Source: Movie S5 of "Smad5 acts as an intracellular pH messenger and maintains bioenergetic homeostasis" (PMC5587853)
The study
The authors use cultured human cells to ask whether Smad5, a known downstream component of BMP signalling, responds to changes in the cells' surroundings (temperature, external pH, osmolarity), and what it does in cell metabolism.

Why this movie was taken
It is one of five time-lapse recordings of the same kind of cells, each under a different change of conditions; this is the hypotonic one. HEK293 cells stably carrying GFP-Smad5 were cultured at 37 °C and then placed in hypotonic conditions for recording. Green is GFP fused to Smad5, so it shows where that protein is and how much. There is no separate marker for nuclei or cell outlines. Single panel showing a crowded field of cells. The printed clock runs from 00:00 to 11:24, most likely minutes:seconds (unit not stated). The exact osmolarity, the moment of the change relative to 00:00, the microscope type and the scale are not given; there is no scale bar.

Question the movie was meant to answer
Does the distribution of GFP-Smad5 within the cells change under hypotonic conditions, and if so, how and how soon?

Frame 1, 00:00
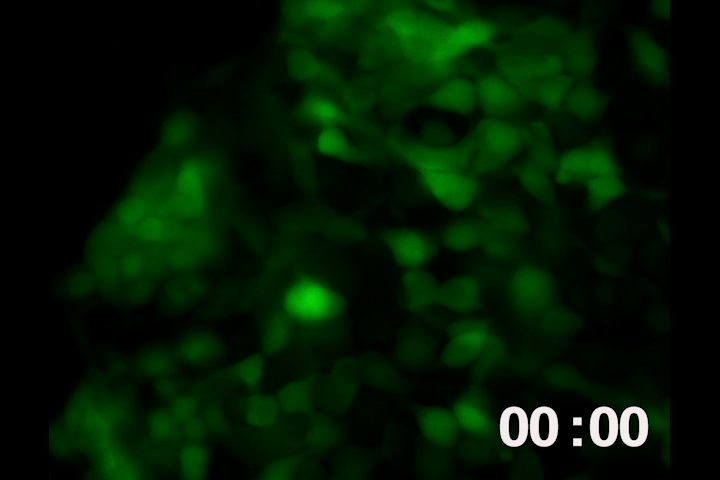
These HEK293 cells make GFP-Smad5, so each cell reports where its pool of this transcription factor sits. Smad5 is known to shuttle continuously through nuclear pores. In BMP signalling, receptor kinases phosphorylate its C-terminal tail, it pairs with Smad4, and the complex accumulates in the nucleus to regulate genes; without that signal, import and export leave it spread across both compartments. The experiment asks whether a physical stress shifts this balance. In hypotonic medium, water enters within seconds to minutes, cells swell, and their ions and proteins are diluted; in many cell types, chloride and potassium efflux then lowers volume and can alter membrane potential and internal pH. Any of these changes could affect Smad5 transport.

At the start, Smad5 appears to occupy both cytoplasm and nucleus: most cells glow smoothly to their edges, with neither a dark nuclear hole nor a sharply bounded bright nucleus. A few rounded cells are brighter centrally, but without a nuclear marker, and with blur from piled-up cells, greater thickness could explain that. Expression differs widely between neighbours, so each cell is best compared with itself. Because the moment of the medium change is not given, this may already be an early hypotonic state rather than a true baseline.

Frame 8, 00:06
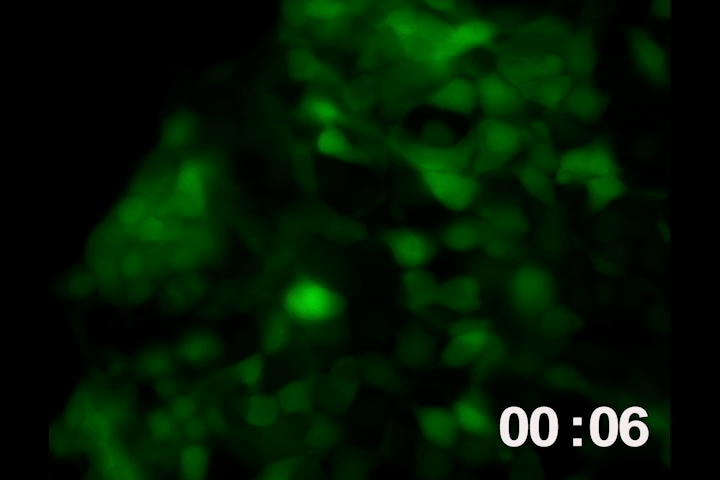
GFP-Smad5 has not visibly redistributed by the next recorded image, one clock step later: each cell keeps its own brightness, its smooth fill and its outline, including the brightest rounded cell and the paired cells beside it. The fusion is roughly 80 kDa, too large to diffuse quickly through nuclear pores, so a net shift needs many rounds of carrier-assisted import or export. Individual molecules are probably still shuttling, but nearly balanced traffic leaves the average pattern unchanged.

The cells also show no measurable swelling. Water entry may be only beginning, may already have slowed, or may be mainly increasing cell height, which this view would hardly show. The steadiness says that Smad5 does not jump between compartments from one image to the next. Because the clock unit is not stated, it does not say how many seconds or minutes that covers.

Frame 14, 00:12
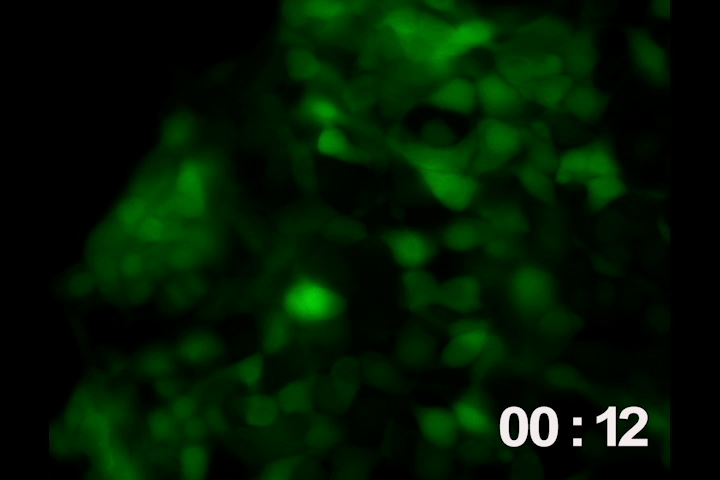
GFP-Smad5 still holds its starting distribution at clock 00:12: no cell has gained a bright nucleus or a dark nuclear hole, and the brightest rounded cell, the paired cells and the spindle-shaped cells beside them keep their outlines and relative brightness. Import and export of Smad5 therefore remain close to balance, or any imbalance is still too small to see.

The unchanged brightness also suggests that the cells are neither losing nor making appreciable amounts of the fusion between these images. It does not rule out dilution by incoming water: if a cell swells mainly upward and the blur comes from wide-field imaging, the same number of molecules lies along the light path, so its brightness could stay nearly constant. A change in nuclear-to-cytoplasmic contrast within a single cell would be a better sign of Smad5 transport than its overall brightness.

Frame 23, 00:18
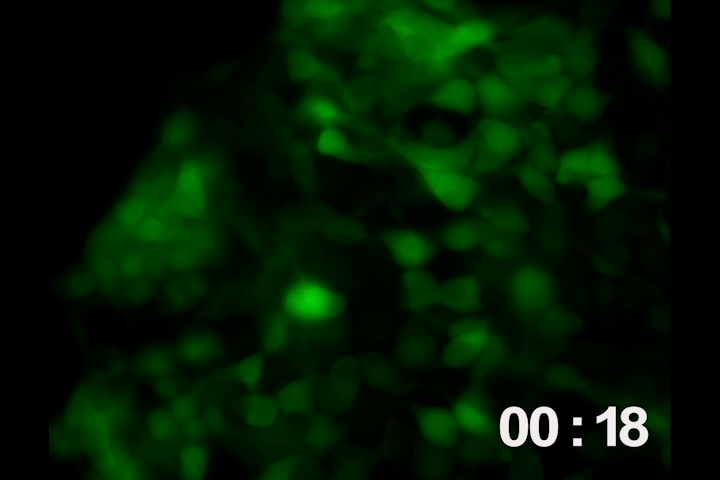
GFP-Smad5 has still not visibly shifted between nucleus and cytoplasm at clock 00:18. Within individual cells, including the brightest rounded cell and the joined pair, the signal stays smooth, with no nucleus emerging brighter or darker than its surroundings. Any imbalance between import and export is therefore still below what this view can resolve.

The spaces between cells give a separate check on swelling: the dark gap around the dim rounded cell in the upper cluster stays open, and the thin processes between neighbours keep their width. The cells are thus not visibly spreading sideways into free space. Adhesion to the dish and to neighbours probably restrains their footprint, so water could still be raising their height. Osmotic entry may have begun without yet triggering Smad5 relocation, but these frames cannot tell that from cells whose water balance has hardly changed.

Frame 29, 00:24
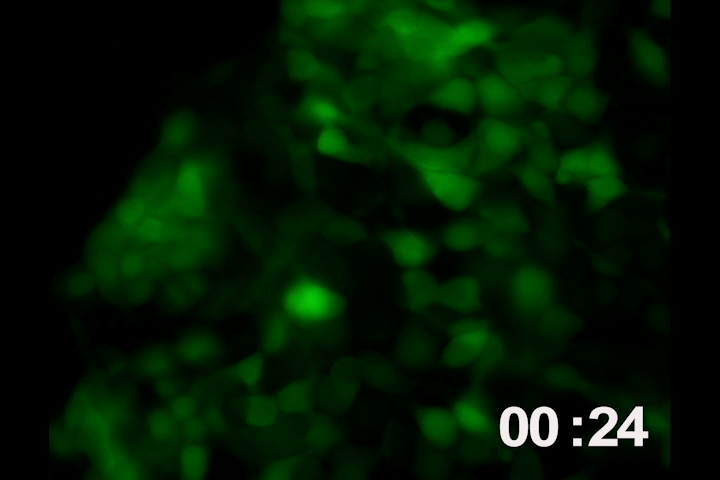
GFP-Smad5 has not visibly moved between nucleus and cytoplasm by clock 00:24: the brightest rounded cell, the joined pair and the dimmer, loosely packed cells around them keep the same smooth fill and relative brightness. Import and export therefore still look nearly balanced to the eye, although a drift too slow to see from one image to the next cannot be excluded.

The cells also keep their plasma membranes sealed. None suddenly dims, as a ruptured cell would when its soluble protein escaped, and no rounded blebs bulge from the edges that can be seen clearly. Whatever water has entered has thus not burst these cells. HEK293 cells probably have spare membrane in folds and microvilli that can open out as volume rises, although such fine structure is not resolved here. Intact cells with little-changed Smad5 fit either a slow response beginning or no response so far.

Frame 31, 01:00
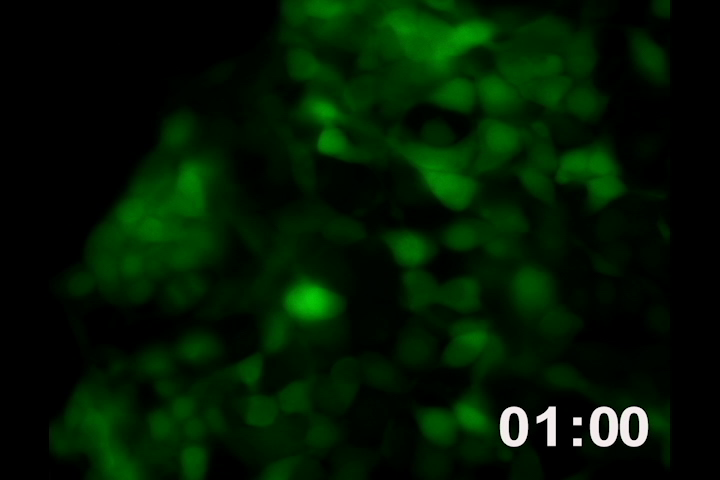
GFP-Smad5 may be just starting to favour the nuclei of a few cells, although the shift is too small to be obvious. The clock passes from 00:24 to 01:00 in one ordinary step between recorded images, so this is no longer a wait than the earlier ones. A rounded cell with visible cytoplasm in the upper cluster now has a centre about 1.7 times as bright as its cytoplasm, against 1.6 at the start. The soft-edged rounded cell, the joined pair and the overlapping cells below them still look smoothly filled.

The cells' footprints are unchanged, so any early bias in Smad5 traffic comes without visible spreading. In HEK293 cells, hypotonic solution opens volume-regulated chloride channels gradually until their current levels off (PMC10242655). Ion and pH changes that build up in that way could tilt import and export slowly, but that is a guess, since nothing here reports ions or pH.

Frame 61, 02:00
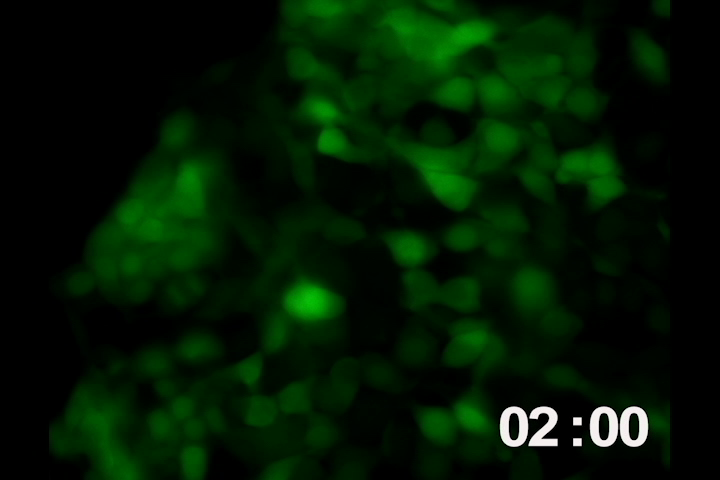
GFP-Smad5 now begins a slow net shift toward the nuclei of many cells. Over these five clock steps rounded centres gain slightly on their surroundings: in an elongated cell with a long tail the centre goes from about 1.3 to 1.5 times as bright as the tail, and a lone body beside the dense wedge-shaped mass and the rounded cell in the upper cluster change the same way. The change per image is well under one percent, so it is easily missed. The brightest rounded cell and the overlapping spindle-shaped cells still look smoothly filled.

A gradual drift of this kind fits import only slightly outpacing export, or somewhat better retention inside the nucleus. The cells stay intact and their overall signal is steady, so the pattern changes without substantial loss of the fusion.

The clock passes from 01:24 to 02:00 in one ordinary step. It therefore counts 30 units per larger unit, as a playback timecode does, and the real time since the hypotonic change is unknown.

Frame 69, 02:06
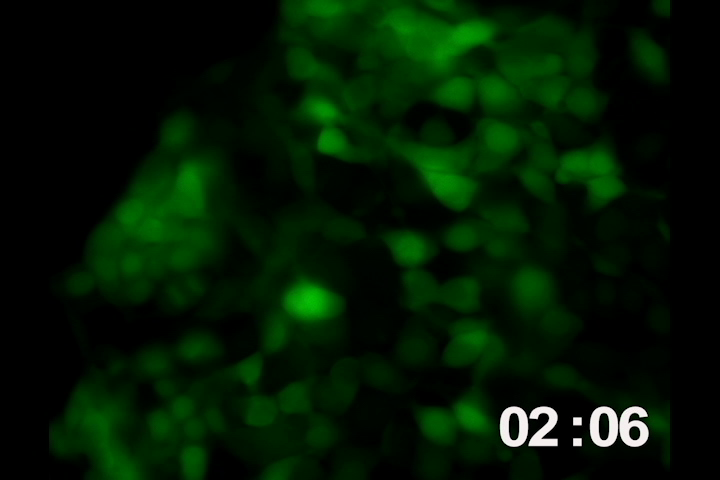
GFP-Smad5 changes very little over this single clock step, and the faint nuclear bias that has built up persists. In the polygonal cluster at the edge of the crowd, rounder and brighter bodies are just discernible inside the angular cells, while the joined pair and the overlapping cells below it keep their smooth fill and outlines.

Water entry could contribute to such a bias without any transport. In other cells the nucleus shrinks in step with the cytoplasm under hypertonic stress, but its swelling under hypotonic stress can level off while the cell keeps growing (PMC10850064). Cytoplasm diluted more than the nucleus would then look dimmer beside it. More import, less export or better nuclear retention would give the same picture. A rise in nuclear signal itself, beyond a fall in the surround, would favour transport.

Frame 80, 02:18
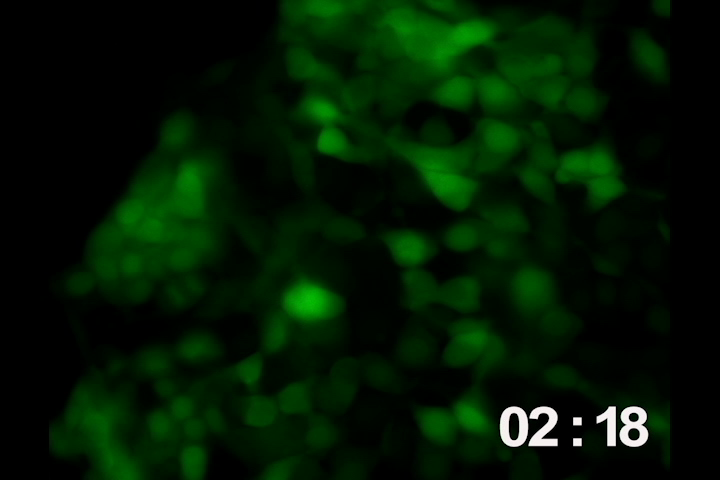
GFP-Smad5 continues its slow drift toward round centres over these two clock steps, too gently to be obvious between neighbouring images. The lone body beside the dense mass stands out a little more from the signal around it, while the brightest rounded cell and the overlapping cells look unchanged.

The cells' uneven expression may help explain this. In a cell with a great deal of the fusion, import carriers or nuclear binding sites could be saturated, so the excess might hide a response by a smaller regulated fraction. Dimmer and flatter cells, such as the lone body and the tailed cell, show the shift earlier than the brightest one. That fits saturation, but thickness is an equally good explanation: in a tall rounded cell the wide-field view adds cytoplasm above and below the nucleus and masks a moderate change.

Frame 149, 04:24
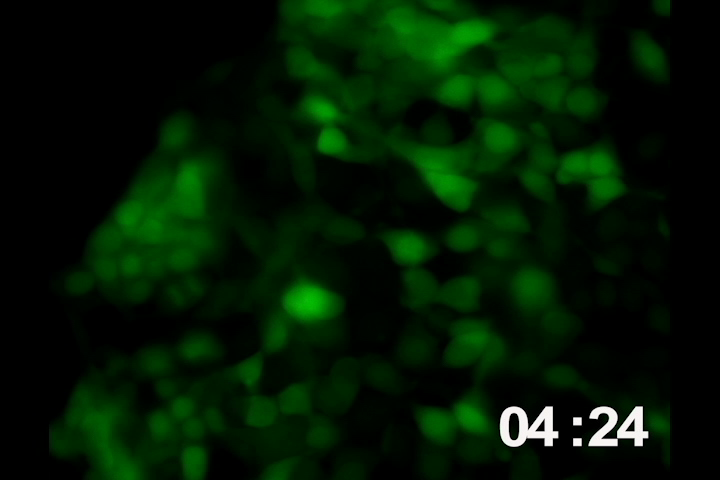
GFP-Smad5 is now gathering in the nuclei of many cells. Over about eleven clock steps, round centres of nuclear size become distinct in the dense wedge-shaped mass, the upper cluster and the polygonal cluster. Their own signal rises by several percent while the signal around them hardly changes. In the upper cluster, one cell's centre reaches about twice the brightness of its cytoplasm, from about 1.8 at the start of this interval. Import, or nuclear retention, has probably begun to outpace export. Other work shows that a fall in cytosolic pH slows Smad5 export and makes it accumulate in nuclei, largely without BMP or TGF-beta signalling (PMC12494554). Hypotonic stress might act that way, but nothing here measures pH.

Focus is an unlikely full explanation, because clear outer cell edges do not sharpen together. The dark gap around the dim rounded cell widens a little instead of closing, so the cells are not spreading; thin cytoplasm is probably fading or retracting there. The joined pair's connecting bridge also narrows, while its cells remain smoothly filled.

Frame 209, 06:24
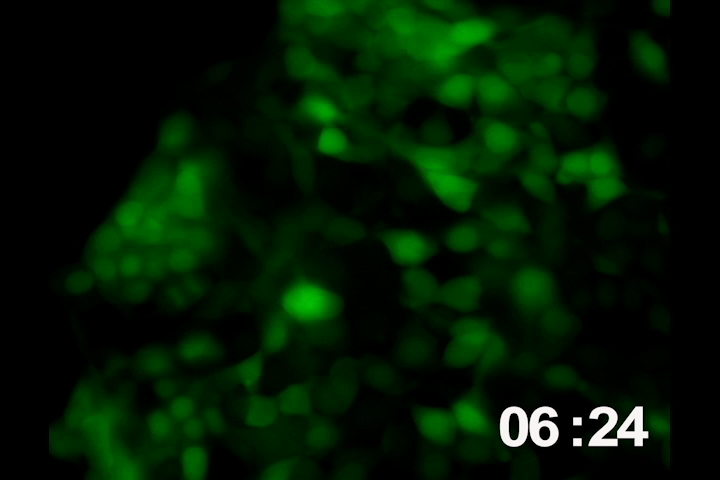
GFP-Smad5 keeps accumulating in nuclei at much the same slow pace. Over these roughly ten clock steps the round bodies in the dense mass become separate and countable, and the pale angular cells of the polygonal cluster now contain discrete bright bodies. The bodies brighten by about four percent while their surroundings stay level. A bright cell with a thin tapering extension shows the contrast most clearly, its centre going from about 3.4 to 3.9 times as bright as the extension. The soft-edged rounded cell also becomes brighter at its centre.

The rise in nuclear signal itself cannot come from bleaching, which would only remove light, so net import or retention is the simplest reading. The pace does not slow as it would if import and export had settled into a new balance, and nothing suggests that volume recovery is switching the response off. A small, sharp bright spot is now clear at the narrow corner of one triangular cell. It may be a local aggregate or a vesicle, and it is exceptional.

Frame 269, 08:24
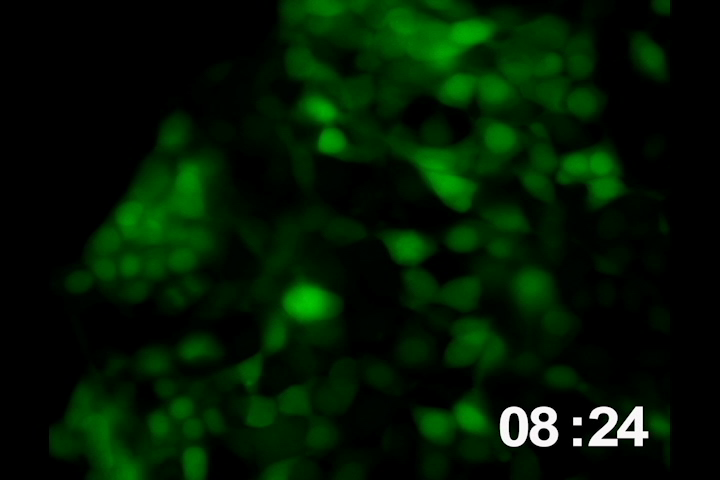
GFP-Smad5 is still moving toward nuclei after about ten more clock steps, and now the two sides of the exchange can be seen together: the round bodies brighten by about two percent while the signal around them falls by a similar amount. In the lone body beside the dense mass, the centre goes from about 2.2 to 2.8 times as bright as its surround. Opposite changes in the two compartments are what transfer from cytoplasm to nucleus should give, and neither bleaching nor a general brightness change would produce them.

The shift is moderate, since most cells keep clear cytoplasmic signal. In BMP-stimulated cells, phosphorylated Smad5 joined to Smad4 is retained in the nucleus, but nuclear gain alone does not show that route. Slower export of unphosphorylated Smad5, as occurs when cytosolic pH falls (PMC12494554), would look the same here. The joined pair and overlapping cells change less visibly, probably in part because they lie across one another.

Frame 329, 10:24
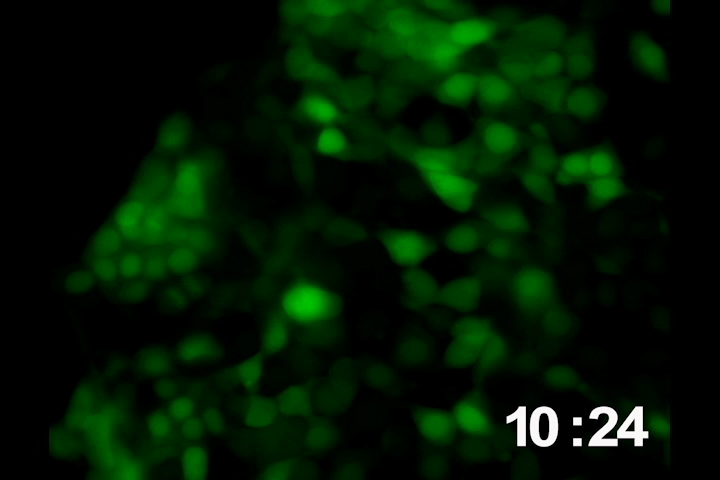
GFP-Smad5 becomes still more concentrated in nuclei, while no nucleus darkens into a hole. By 10:24 the whole field has begun to dim, bright and faint parts alike, which probably reflects illumination or bleaching and not loss from the cells. Cytoplasm fades more than the round bodies, by about seven percent against three, so the contrast still grows. In the cell with a tapering extension the centre goes from about 4.5 to 5.6 times as bright as the extension, as the extension almost disappears.

The missing dark holes argue against net export, which would be easiest to see in the flatter, well-separated cells. Hypotonic conditions are instead followed by nuclear gain. Even the brightest rounded cell takes part to some degree: its flank fades more than its centre, although a slight change of shape could add to that. Because all signal is falling, only the comparison of nucleus with cytoplasm inside one cell is informative from here on.

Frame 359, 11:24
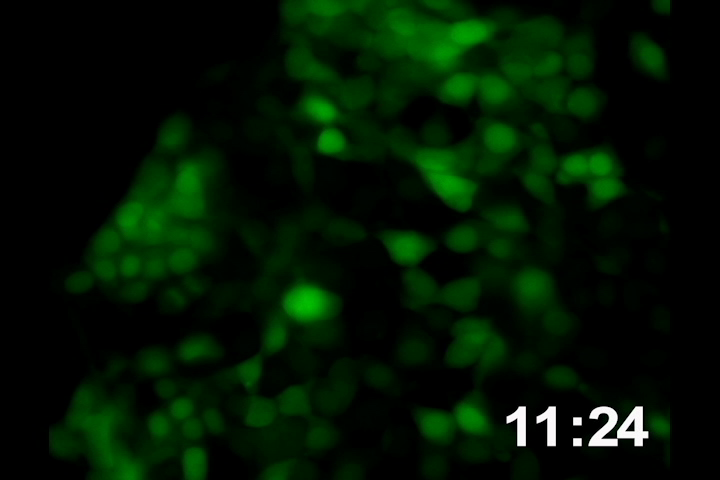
GFP-Smad5 ends the recording still drifting toward nuclei, with no sign of a plateau. Field-wide dimming continues, so the round bodies also lose light, but the cytoplasm around them loses slightly more. The rounded cell in the upper cluster ends with a centre about 2.4 times as bright as its cytoplasm, against 1.6 at the start; the cell with the tapering extension reaches about six, from nearly three. The dense mass now reads as a set of separate nuclei in faint cytoplasm. Apart from the bright spot at one triangular cell's corner, the fusion forms no clumps or rim at the plasma membrane, so most of it probably remains soluble.

Slower export with continued import would empty the cytoplasm into the nucleus gradually, and that is the pattern seen. Faster import, nuclear retention or unequal dilution by water could contribute, and the movie does not separate them. How soon the response follows the medium change remains open: the step from 10:24 directly to 11:00 again shows that the clock does not read minutes and seconds.

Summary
Smad5 shuttles through nuclear pores, so its distribution reflects import, export and retention by binding partners. Hypotonic medium draws water into cells and can alter their ions, pH and volume, any of which could shift that balance.

At 00:00 GFP-Smad5 fills most HEK293 cells smoothly, and the first few images look alike. A slow nuclear gain is measurable by about 01:00 to 02:00, becomes visible as round bodies by 04:24, and continues at a nearly steady pace to the end. By 11:24 the dense wedge-shaped mass, the upper cluster and the polygonal cluster at the edge of the crowd show discrete nucleus-sized bodies in faint cytoplasm. In a cell of the upper cluster the centre goes from 1.6 to 2.4 times as bright as its cytoplasm. The cells remain attached, with no visible bursting or sideways spreading.

The printed clock counts 30 units per larger unit, like a playback timecode, so it orders events without giving biological minutes.

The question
Yes: GFP-Smad5 shifts from cytoplasm toward nuclei in many cells, gradually and without reaching a plateau. Until about 09:00 the round bodies brighten while the thin cytoplasm of several flat cells dims. Bleaching alone cannot do that, and outer cell edges do not sharpen as a focus change would require. After about 10:06 the whole field dims, so only ratios within cells are reliable there. No dark nuclear holes appear. In the paper's cold, alkaline and hypertonic movies such holes do form, while the acid movie shows round bodies emerging as here.

Other work links this to pH: lower cytosolic pH slows Smad5 export and causes nuclear accumulation, largely independently of BMP and TGF-beta signalling (PMC12494554), and raised osmotic pressure alkalises the cytoplasm (PMC11585160). Hypotonic acidification is thus a plausible cause, but pH is not measured here. How soon the response occurs is unknown, because neither the image interval nor the moment of the medium change is given, and no marker confirms nuclei.

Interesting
Cells respond unevenly. Flat cells with visible cytoplasm change most, while the joined pair and overlapping cells show it least. Saturation by excess fusion or the thickness of the cells could explain this. I am fairly sure of the difference, not its cause. Confocal imaging with a nuclear dye could relate each cell's ratio to its expression.

Thin cytoplasm disappears from view. The dark gap around a dim rounded cell widens steadily, the joined pair's connection narrows, and a tapering extension almost vanishes. This could be Smad5 leaving thin cytoplasm or real retraction during volume regulation. My confidence in the change is high; a membrane marker would separate the causes.

Two short parallel bright bars at the foot of the dense mass keep the same spacing while the space between them darkens. They may be the nuclei of recently divided daughters, clearing Smad5 from the cytoplasm between them. My confidence in that identity is low; a DNA dye would test it.

